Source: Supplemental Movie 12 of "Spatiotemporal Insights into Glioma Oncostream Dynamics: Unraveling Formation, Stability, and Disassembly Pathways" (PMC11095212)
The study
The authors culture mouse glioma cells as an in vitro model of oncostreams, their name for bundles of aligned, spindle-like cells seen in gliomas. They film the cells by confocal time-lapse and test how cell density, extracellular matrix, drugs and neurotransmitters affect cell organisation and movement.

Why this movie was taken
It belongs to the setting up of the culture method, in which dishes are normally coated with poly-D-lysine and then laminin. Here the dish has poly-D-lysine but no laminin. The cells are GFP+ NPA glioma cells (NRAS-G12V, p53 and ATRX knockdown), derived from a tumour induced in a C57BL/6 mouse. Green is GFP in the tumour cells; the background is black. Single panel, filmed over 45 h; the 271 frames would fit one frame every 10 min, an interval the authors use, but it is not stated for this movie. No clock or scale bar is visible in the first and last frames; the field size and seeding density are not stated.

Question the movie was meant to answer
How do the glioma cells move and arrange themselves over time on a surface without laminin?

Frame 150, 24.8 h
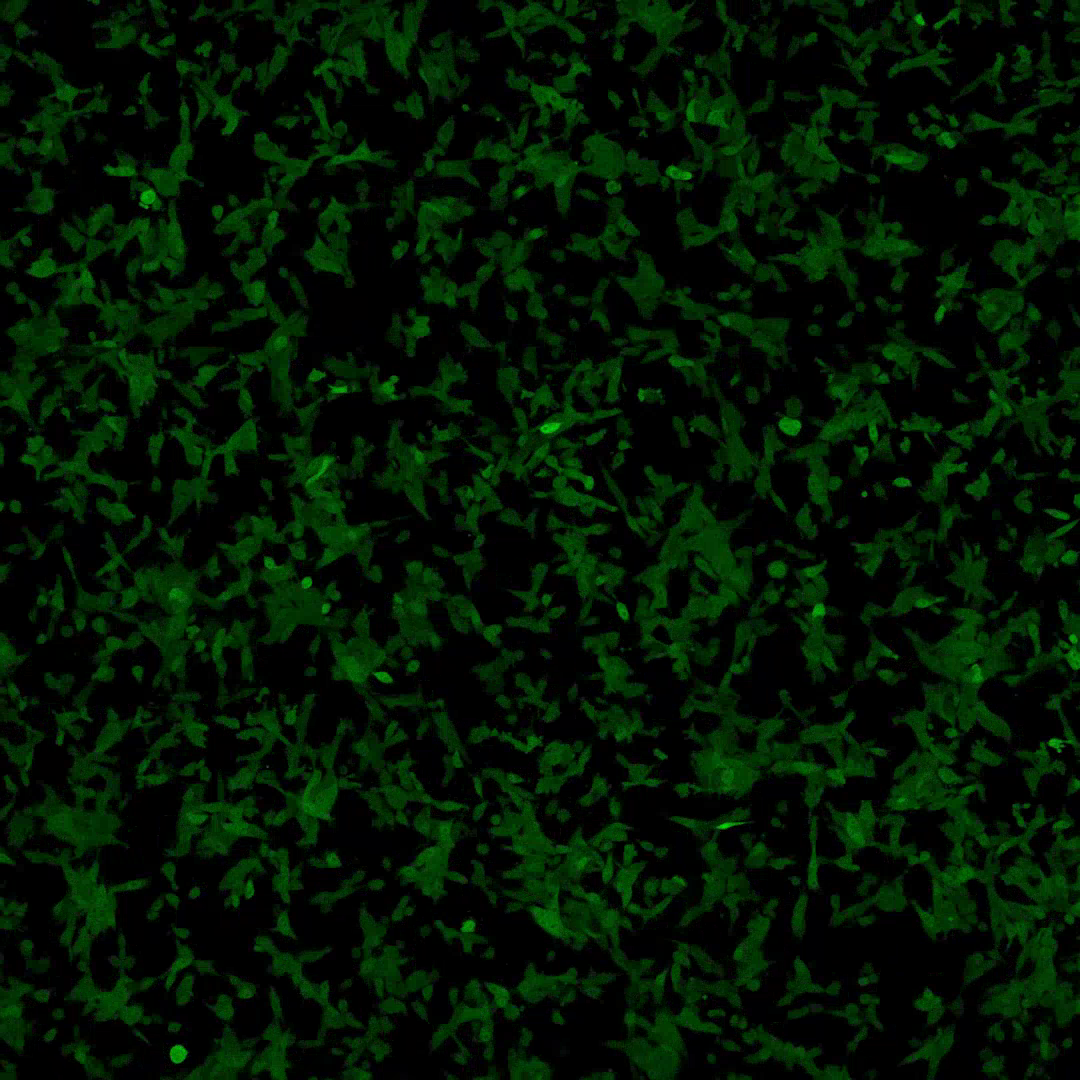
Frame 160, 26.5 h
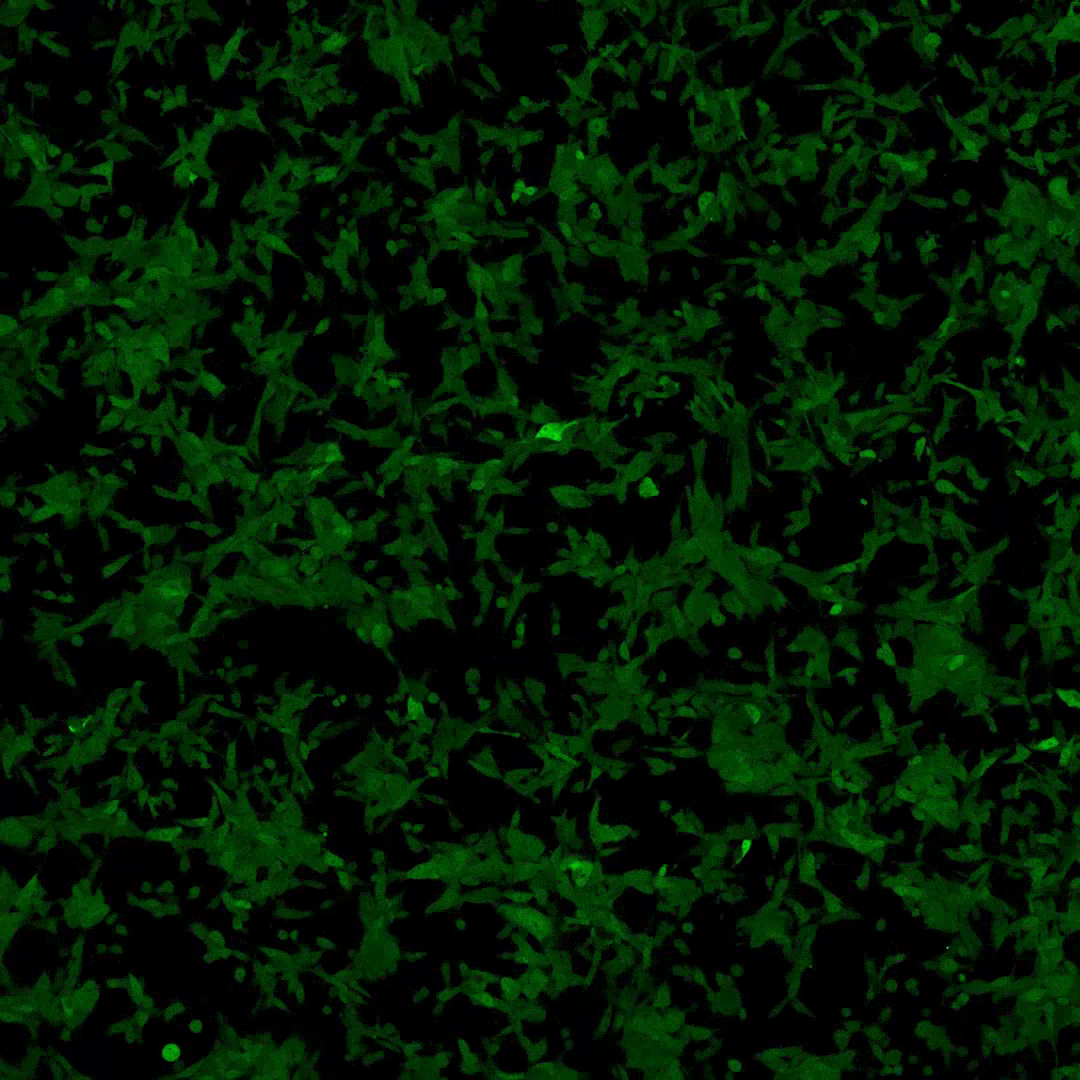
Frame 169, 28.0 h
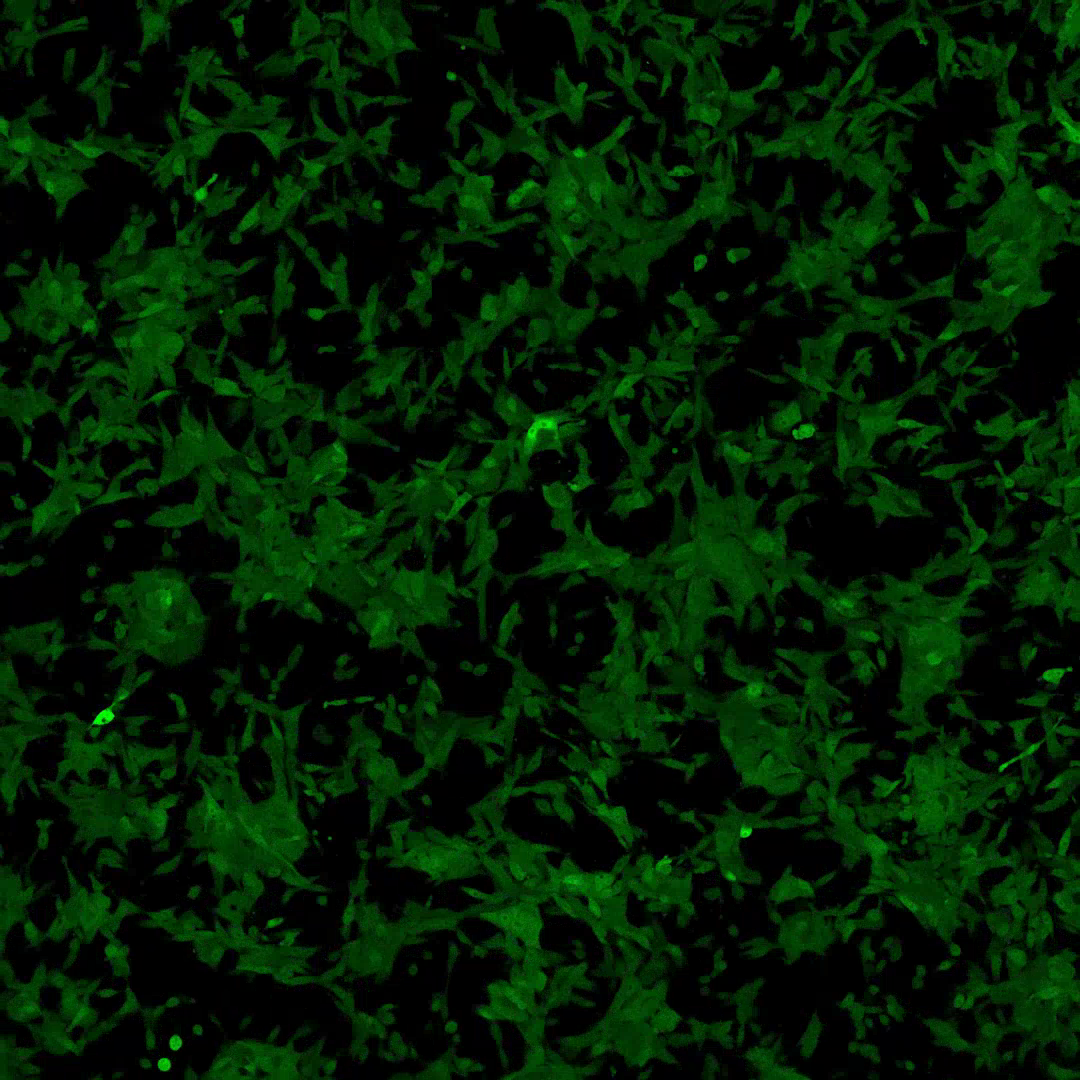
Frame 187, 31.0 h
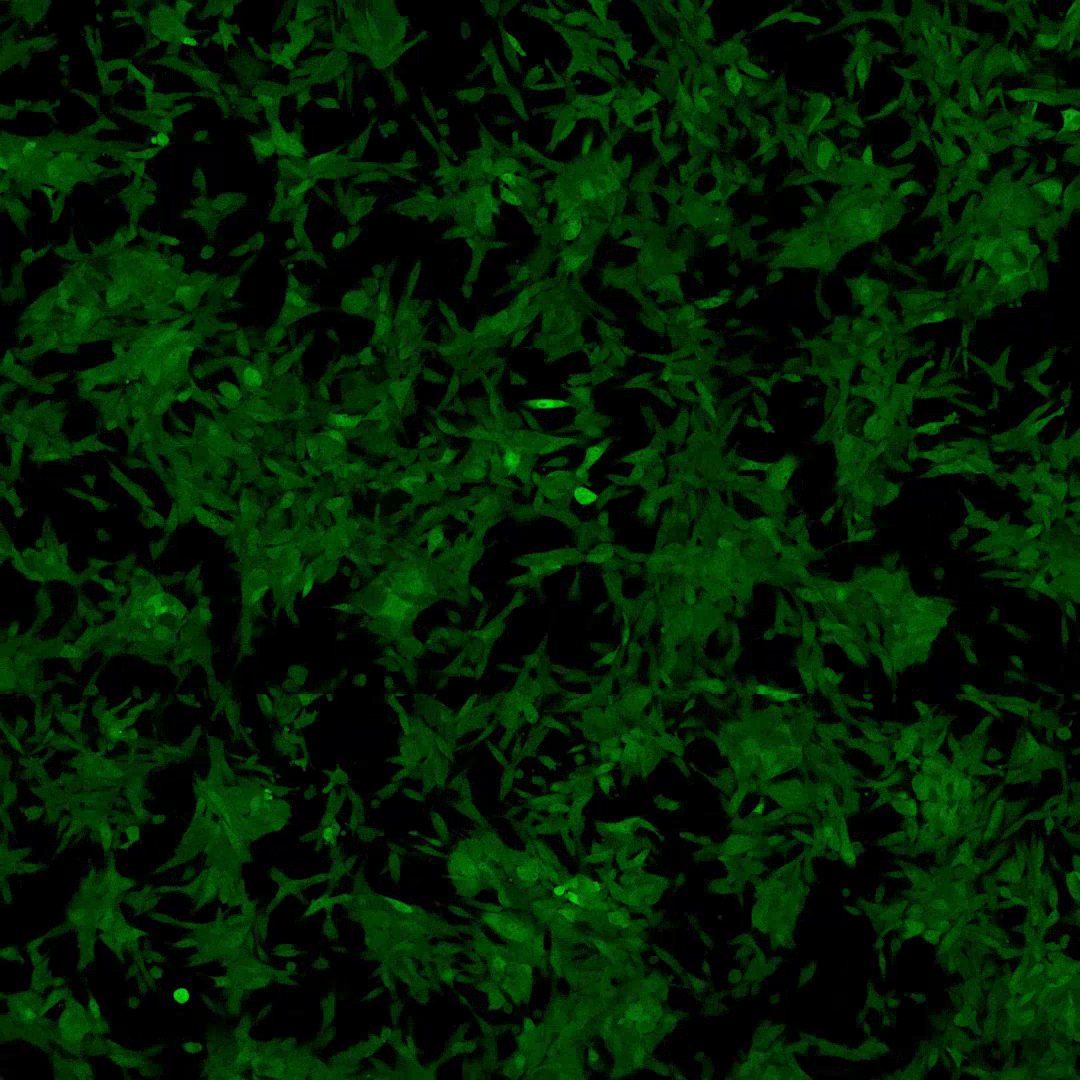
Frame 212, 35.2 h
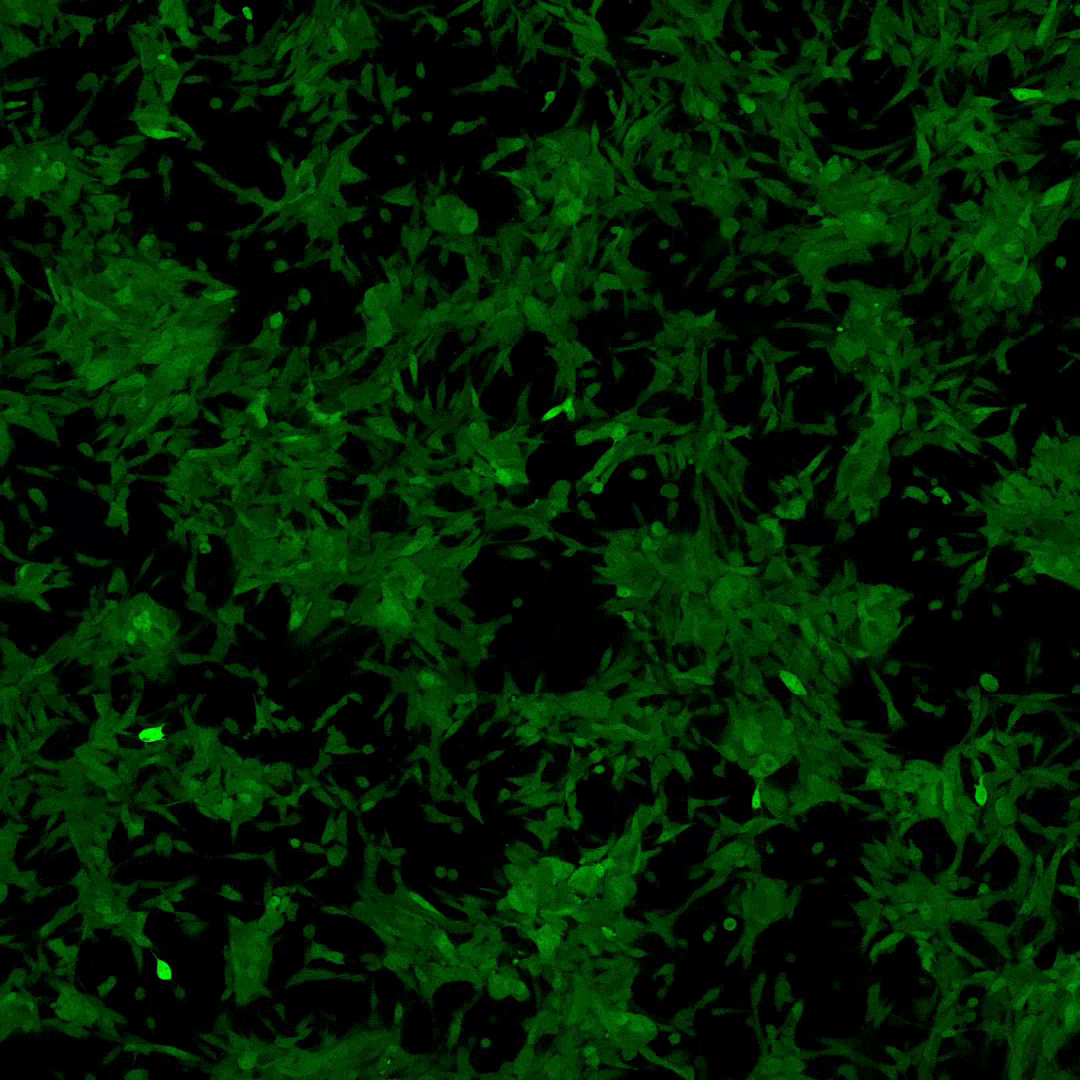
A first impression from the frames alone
Single cells in the late gaps are compact again, suggesting grip fails outside the patches too. Seen: at 42–45 h many isolated cells are small, round or short spindles, although flattened, angular cells were common at 22–25 h. Isolated bodies are about three times as numerous as at 31–32 h. Inference: pulling by neighbours cannot by itself round a cell with no neighbours, so adhesion may be falling cell by cell, for example through matrix stripped by retreating sheets, matrix-degrading proteases or ageing medium. Alternatively, freshly torn-off cells have not yet respread, or divided cells are smaller. This separates a pure tension model from a loss-of-adhesion model.

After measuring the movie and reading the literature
Late lone cells show no clear re-rounding
Late in this one film many small single cells sit in the bare gaps between tumour-cell patches, but most of the increase is gaps reopening, and any shrinkage or rounding of lone cells is too small and too dependent on how cells are outlined to show that they lost their grip.

The claim needs direct evidence about adhesion (matrix staining, reseeding, traction), which a single GFP film cannot give. What can be tested is whether lone cells at the end are smaller and rounder than equally isolated cells earlier. The answer is mixed, with most tests finding no clear change.

The late picture is real: many discs and short spindles lie in the gaps. Isolated objects rise from 31 per frame at 31-33 h to 153 at 43.5-45 h, but there were 132 at 22-25 h. The field was about three quarters covered at 32 h and 40% at 24 h and 45 h. Per dark area, late cells are 1.3 times as dense as at 22-25 h. Most of the rise is therefore gaps closing and reopening.

For shape, the result depends on the outline. With fixed outlines, sizes and roundness overlap between 22-25 h and 43-45 h, and at matched clearance up to 16 px late cells are as large or larger at three thresholds. With outlines relative to each cell's peak, late cells are smaller, 124 against 144 px, without being rounder, and smaller in every clearance class. GFP brightness rises late, so neither outline is neutral. Nothing changes between 31-33 h and 45 h by the relative outline. The measure does detect known rounding at 0 h.

The best case for the first reader is the most isolated class. Cells more than 16 px from anything have area 124 px late (n=116) against 175 px at 22-25 h (n=43), and 47% against 37% are round. The wide resampled intervals include zero against every period from 16 to 25 h. Compact cells also become spread less often late (34 of 344 against 22 of 118 steps), and far-isolated round cells grow less over an hour (only 14 early). These lean towards poorer spreading but are not independent samples.

Freshly separated cells (75 of 249 tracks) become somewhat rounder within 10 min and do not respread in an hour. Roundness rises with time since the ground was patch up to 6 h and then falls, so no steady decay of grip is shown.

Two other films, one on laminin and one with an integrin blocker, lose their isolated cells instead, but they are shorter and are weak controls.

Fig. S1A shows the scattered cells at 45 h; the paper reports clustering and does not measure them in what I read. Weakly adhering round glioma cells that aggregate are known. I conclude that renewed compaction is not established, that adhesion loss is neither shown nor excluded, and that a small effect in the most isolated cells has about a 12% chance of being real.

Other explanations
1. Cell-by-cell loss of grip (about 12%). For: smaller peak-relative area; the most isolated cells lean smaller and rounder; compact cells became spread within 30 min in 34 of 344 steps late and 22 of 118 early (p=0.015, non-independent); far-isolated round cells followed for 60 min kept their area late (ratio 1.06, n=75) but grew early (1.19, n=14); round fraction rises 0.25, 0.30, 0.37 with 0-1, 1-3, 3-6 h since the ground was patch. Against: it falls to 0.31 and area goes back up to 174 px after 6 h; no fall with fixed outlines at matched clearance; no change from 31-33 h.
2. Freshly torn-off cells (about 8% as main cause). Of 249 tracks lasting at least 1 h, 75 began on former patch pixels. They go from round 0.21 to 0.37 within 10 min and to 0.32 at 60 min; area 158, 164, 148, 164 px. So there is some early rounding after separation, without respreading within 1 h; tracks starting elsewhere are as round (0.34-0.43).
3. Smaller daughter cells, dead or floating cells (about 5%): blebbed and very bright bodies are visible; no nuclear or death marker.
4. Outline or brightness effect: probably contributes to the peak-relative area fall; not proven.

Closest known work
PMC7001941 (opened, passages; nearest): F98 and U87 glioma cells on PEG gels with or without poly-L-lysine stay round, adhere weakly, aggregate within a day and compact. Same: clustering on a weakly adhesive, matrix-free surface. Differs: soft gel, and no report in the passages read of lone cells rerounding late. What would be left as new is that late rerounding, which this film does not establish. PMC11095212 (opened, passages): same movie, reports clustering only. PMC1201133 (opened, abstract and passages): laminin, fibronectin and collagen IV raise C6 glioma adhesion; no lone-cell time course in them. PMC8514103 (abstract only): HRAS turns epithelial monolayers into aggregates.

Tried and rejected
Tests the adhesion claim needs that cannot be run here: laminin and fibronectin staining, reseeding on vacated ground, traction, a death marker, a second film. Run: fixed and peak-relative outlines, area caps, patch distance; touching cells and shape switching (14); age after separation and time since the ground was patch (26); matched clearance with six outline rules (30); the most isolated class with resampled intervals and 60-min follow-up (35). A check returned no output and was rerun in reduced form as 35. The high-threshold table of a check was cut off; a check replaces it. My first draft said there was no trend at all and that lone cells were never measurably spread; both were too strong and are withdrawn. Tracks are short (median 7-8 frames) and cells repeat across frames.

